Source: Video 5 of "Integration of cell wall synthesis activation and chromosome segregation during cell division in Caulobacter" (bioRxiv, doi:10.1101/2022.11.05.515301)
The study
The authors change the level of FzlA, an essential division protein that binds the tubulin homolog FtsZ, and use time-lapse imaging, genetics and single-molecule tracking to study how it relates to the enzymes that build the cell wall at the division site.

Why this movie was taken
It is one of several example movies of individual cells with excess FzlA, in an otherwise wild-type background. fzlA is overexpressed from a xylose-inducible construct (0.3% xylose for 1 h before and throughout imaging; FzlA about 20 times the wild-type level). Newborn swarmer cells were isolated by density centrifugation, placed on an agarose pad and filmed by phase contrast with a 100x objective; cells appear dark on a grey background. There is no fluorescent marker. Single small cropped panel; parts of other cells may appear at the edges. One frame every 5 min for 4 h. No clock or scale bar is visible in the frames examined; pixel size not stated.

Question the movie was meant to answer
How do the size, shape and appearance of a cell overproducing FzlA, and of any progeny, change over the 4 h?

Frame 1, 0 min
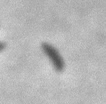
This newborn Caulobacter swarmer cell has yet to start division: it is a short, gently curved rod, uniformly dense in phase contrast, with no visible waist. From other work, the curvature comes from crescentin, a filament along the inner side of the bend. A swarmer normally differentiates into a stalked cell, begins replicating its chromosome and elongates. As the origins separate, MipZ gradients clear FtsZ from the poles, and FtsZ assembles near midcell into a ring of short, moving filaments. FzlA binds and curves these filaments and is needed for constriction. Genetic evidence links it to activation of FtsW and FtsI, the enzymes that polymerise and crosslink septal peptidoglycan. Inward wall growth then narrows the cell and divides it into unequal stalked and swarmer daughters.

The experiment asks what happens when FzlA is about twenty times too abundant: constriction might start earlier or run faster, or the excess might disturb FtsZ and its enzymes, altering size or pole shape. The cell has already had an hour of xylose, yet its outline still looks ordinary. One pole tapers slightly more than the other, which could be normal polarity or slight tilt. Phase contrast cannot show whether a Z-ring has formed. A neighbour lies at the edge, not touching it.

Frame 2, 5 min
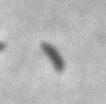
The cell is still in its early growth phase and shows no sign of dividing. It keeps the same gentle bend, even width and uniform density, with no waist. Its length may have risen by a few percent, but a difference that small is within the blur of the poles. It is about what growth predicts: in rich medium a Caulobacter cell takes roughly one and a half to two hours per cycle, so five minutes of wall insertion along the sides should add little.

The lack of a waist shows that excess FzlA has not driven visible constriction in this newborn cell. That fits the idea that FzlA acts through FtsZ, which in newborn swarmers sits mostly at a pole and is scarce until the swarmer-to-stalked transition. FzlA probably has little midcell FtsZ to work on yet, though a shallow early constriction would be hidden at this resolution.

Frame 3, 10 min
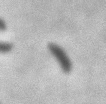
The cell remains an undivided, probably pre-division swarmer. Its bend, width and even density match those at 5 min, no waist has formed, and any gain in length is still within the blur of its poles. It has not swum: its neighbour is displaced by the same amount, so the whole field shifted, and this shift also brought a second cell into view.

Ten minutes of imaging, after an hour of induction, have therefore not produced visible constriction or swelling. This is probably still G1, when, from other work, CtrA blocks replication initiation and keeps *ftsZ* transcription low. Its later clearance allows both to begin, so excess FzlA may have little effect on shape until a midcell FtsZ ring assembles. The frames cannot show whether that transition has started; no stalk can be made out.

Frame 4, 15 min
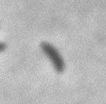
The cell is still an undivided rod, and its shape did not measurably change over these five minutes. Its bend, width and even density match those at 10 min, and no waist interrupts either flank. Any gain in length is again only a few percent, within the blur of the poles. The remaining neighbour is displaced along with it, so this is field drift, not swimming.

The steady width is informative. If excess FzlA were disrupting wall synthesis throughout the cell, bulging or an irregular outline would be a likely sign, and none is visible. The sidewall machinery, which from other work is organised by MreB and PBP2, is therefore probably working normally. That still fits an effect confined to where FtsZ assembles, but does not prove it, because damage might take more growth to show. Whether FtsZ has begun moving to midcell cannot be judged without a label.

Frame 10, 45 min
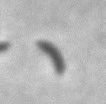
The cell is now clearly elongating, and it is still undivided. Its length has risen by roughly a fifth since 15 min while its width has hardly changed, so new wall is going into the length of the rod. That corresponds to a doubling time of about two hours, close to normal, so excess FzlA is not noticeably slowing growth.

The cell also bends more, most clearly from about 35 min. Crescentin, which in other work slows wall insertion on the inner side, would deepen the curve as the rod lengthens, though a slight roll on the pad could also expose more of it.

The inner flank is more concave, but the outer flank shows no matching notch, so this is curvature, not a waist. By this age wild-type swarmers have usually begun the stalked transition and are moving FtsZ to midcell. FzlA may therefore now have filaments to bind, but no visible constriction has followed yet.

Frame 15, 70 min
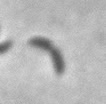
The cell has begun to constrict. By 65 min its outer flank flattens near midcell, and by 70 min a shallow notch there faces the concave inner flank, making a true waist, which curvature alone would not produce. FtsZ has therefore probably assembled at this site, with FtsW and FtsI directing new septal peptidoglycan inward. The two halves are still broadly joined, so division is far from complete.

The cell also lengthened by a fifth to a quarter in these 25 min at nearly constant width, so elongation continues at about the earlier pace or slightly faster. The waist lies a little nearer one pole, as expected for Caulobacter's unequal division, although blur makes the offset uncertain.

Excess FzlA has not blocked constriction. Nor is its onset clearly early. The study's empty-vector control cell first shows a waist at about 120 to 130 min, but it began its movie about a fifth shorter, and both cells pinch at nearly the same length. The earlier clock time here may simply mean that this cell started larger and grew faster. Whether FzlA speeds the pinching will depend on how quickly this waist closes.

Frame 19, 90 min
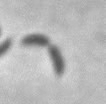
The cell is finishing constriction and has nearly become two daughters. The waist deepens steadily: it is plain on both flanks by 75 min, a thin neck by 80 min, and only a faint bridge by 85 to 90 min. FtsW and FtsI are probably building septal wall here while hydrolases split it and the outer membrane is drawn inward. The halves now meet at a sharper angle, suggesting that the thin junction bends like a hinge. The cytoplasms may already be sealed apart, but phase contrast cannot show that or prove complete separation.

The whole cell also lengthens by 15 to 20%, so growth continues during division. One compartment remains shorter, probably the future swarmer, although no stalk confirms polarity.

The visible pinch has nearly closed within about 20 to 25 min. The waist of the empty-vector control cell closes to the same degree in about the same time, so this one cell shows efficient constriction but no obvious speeding. A modest difference would be lost at five-minute frames and needs many cells. Neither half is swollen or filamentous.

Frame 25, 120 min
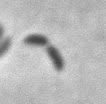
The two halves abruptly stop growing and shrink, just after the neck has closed to a faint bridge. At the earlier pace each should have lengthened by roughly a fifth in 30 min. Instead both shorten by about 10 to 13%, mostly between 95 and 100 min, then hold their size while looking denser and more sharply outlined. The likeliest reading is that both lost water or turgor, concentrating the cytoplasm. A focus change may add to the contrast but would not hide normal growth, and the empty-vector control shows no such step as its daughters grow on after division. In a companion FzlA-overproducing cell, one daughter shrinks and darkens in the same way and stays that size, while its sister dips slightly and soon resumes growth. Lysis is unlikely here, because lysed cells turn pale in phase contrast.

The daughters remain end to end with a faint grey link at the old neck. This does not show failed separation: the control's daughters also looked joined for 20 to 25 min, until they grew past each other. Neither daughter shows a new waist. A second neighbour comes increasingly into view from about 95 min while the pair stays put, so that cell is still growing or being moved.

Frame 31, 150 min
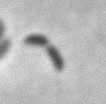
The two daughters remain arrested: neither measurably lengthens, widens or constricts in these 30 min, when the earlier growth rate would have added roughly a fifth to each. They also keep their angle and the faint link at the old neck. Daughters that neither grow nor swim would stay abutted whether or not their envelopes have parted, so the link says little about separation.

This is not simply a newborn swarmer's G1, which pauses replication but not elongation. Both halves stopped together, suggesting a shared cause acting around the end of division, perhaps damage to the envelope as the new poles formed. Pad conditions are another candidate, but in a companion movie of the same overproducing strain one daughter halts while its sister keeps growing, which is hard to explain by the pad. Their steady density argues against lysis, though intact cells can still be dormant or dead.

The upper neighbour's visible outline extends along the edge and the lower one's end becomes blunter, while the pair does not move. Growth, pivoting or pushing could each do this, but the neighbours are at least not as inert as the pair. One pair still cannot prove that excess FzlA caused the arrest.

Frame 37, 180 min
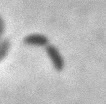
The daughters are still arrested, and neither has measurably grown, widened or begun a new waist since 150 min. Their lengths, density and angle are the same within blur, and the faint link at the old neck persists. The standstill has now lasted about 80 min. That is long enough to expect another division: in the empty-vector control, one daughter is pinching again about an hour after its own neck closed. A wild-type stalked daughter re-enters replication without a G1 delay, so at least one of this pair should have been well elongated by now.

The cropped neighbours do not advance toward the pair, but they slide apart from each other while the pair stays fixed. They are therefore still being moved, by their own growth, by pivoting or by cells out of view. This gives no support to a pad-wide standstill, though most of each neighbour is hidden and they presumably overproduce FzlA too. Stable density still argues against lysis, but not against death. With growth stopped, this pair cannot show how excess FzlA shapes later divisions.

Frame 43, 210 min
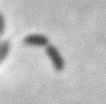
The daughters remain arrested, with no measurable growth, widening or new waist in either, and the faint link at the old neck is unchanged. The standstill has now lasted about 110 min, roughly a whole doubling time at the earlier pace, so even a swarmer daughter, despite its G1 delay, would normally have elongated well by now. Their density is steady, so the envelopes are probably still holding in the cytoplasm, although that does not show whether the cells are alive. In another companion FzlA-overproducing cell, a daughter that shrank and darkened like these turned pale within about 45 min, as lysing cells do. This pair has not followed that course.

The upper neighbour's visible outline extends further along the edge and slightly further into view, while the lower neighbour's end draws back a little without a clear change in density, widening the gap between them. Such movement beside a fixed pair suggests that nearby cells are still growing or being pushed. That makes a general failure of the pad less likely, but with both neighbours cropped it remains indirect.

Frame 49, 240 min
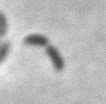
The two daughters end the movie still arrested: neither measurably grows, widens or starts a new waist, and the faint link at the old neck holds. Growth has now been absent for about 140 min, longer than the earlier doubling time, so this is not an ordinary cell-cycle pause. Their steady density still argues against lysis, but cannot separate dormancy from death.

The upper neighbour's flank comes further into view while the pair stays put, so this is not drift of the whole field. It could be growing, pivoting or being pushed by something out of view. Growth of that cell or of one behind it is the simplest reading, which makes a pad-wide arrest less likely.

Over 4 h, this cell with excess FzlA elongated at a near-normal pace and pinched efficiently without swelling or filamenting, but its daughters shrank slightly and never grew again. The empty-vector control cell's daughters kept growing and divided again within its 4 h, while each companion FzlA-overproducing cell also had a daughter that stopped growing after division. The comparison points to a harmful effect of excess FzlA that appears around the end of division. The movie does not show the mechanism, and how often this happens needs counts of many cells.

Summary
Caulobacter swarmers elongate by sidewall growth, then divide at an FtsZ ring near midcell. From other work, FzlA binds and curves FtsZ filaments and influences the rate of constriction (PMC5760450); it is also linked to activation of FtsW and FtsI, which build septal wall. Here a newborn with excess FzlA stayed a smooth, curved rod from 0 to 15 min. By 45 min it was clearly elongating and bending more, at nearly constant width, with a doubling time near two hours. A waist appeared by 65 to 70 min and narrowed to a faint bridge by 85 to 90 min, so septal synthesis was probably active and efficient. The cell was then nearly 1.9 times its starting length, divided slightly unequally. Between 90 and 100 min both halves stopped growing, shortened by 10 to 13% and looked denser. From then to 240 min they neither grew nor started a new waist, and a faint link between them remained. Their density stayed steady, arguing against lysis.

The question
Through the first cycle, the cell lengthened and divided without obvious swelling, filamentation or abnormal poles (0, 15 and 90 min). Its progeny became shorter and denser-looking and then kept the same size (150 and 240 min); each ended somewhat shorter than the newborn mother. They did not regrow. Excess FzlA therefore did not block the first constriction, and the late defect is that both daughters halted growth. The empty-vector control cell closed its waist in a similar 20 to 25 min, and its daughters kept growing and divided again, with no shrinking step. Two companion FzlA-overproducing cells also had a daughter that shrank and stopped; in one of these the sister grew on, and in the other the stopped daughter later turned pale, as in lysis. This pattern favours an effect of excess FzlA appearing around the end of division over general pad stress, although these are single example cells and the frames do not show the mechanism.

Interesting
1. Both daughters stopped and shrank together just after the neck nearly closed. Hyperactive or badly timed septal synthesis could leave new poles with weak wall, so that turgor or energy is lost when the cells part. The arrest is clear; focus may add to the darkening. Propidium iodide and a membrane-potential dye, with FtsW or FtsI activity lowered in the same strain, would test this.

2. The faint link persisted for about 150 min after the neck had nearly closed. Residual wall or outer membrane may hold the daughters together, but they may simply touch: the control's daughters also looked joined until growth pushed them past each other 20 to 25 min later, and this pair had no growth to do that. Photobleaching a cytoplasmic fluorescent protein would test compartment sealing, and electron cryotomography would show what joins them.

3. The cell divided before doubling its visible length, but this is not evidence of early division. It began about a quarter longer than the control newborn, and both first pinched and nearly closed at about the same lengths. The daughters are short mainly because they shrank and then failed to grow. Titrating xylose and measuring division length, constriction rate and fluorescent D-amino acid labelling in many cells would show any smaller shift from elongation to constriction.

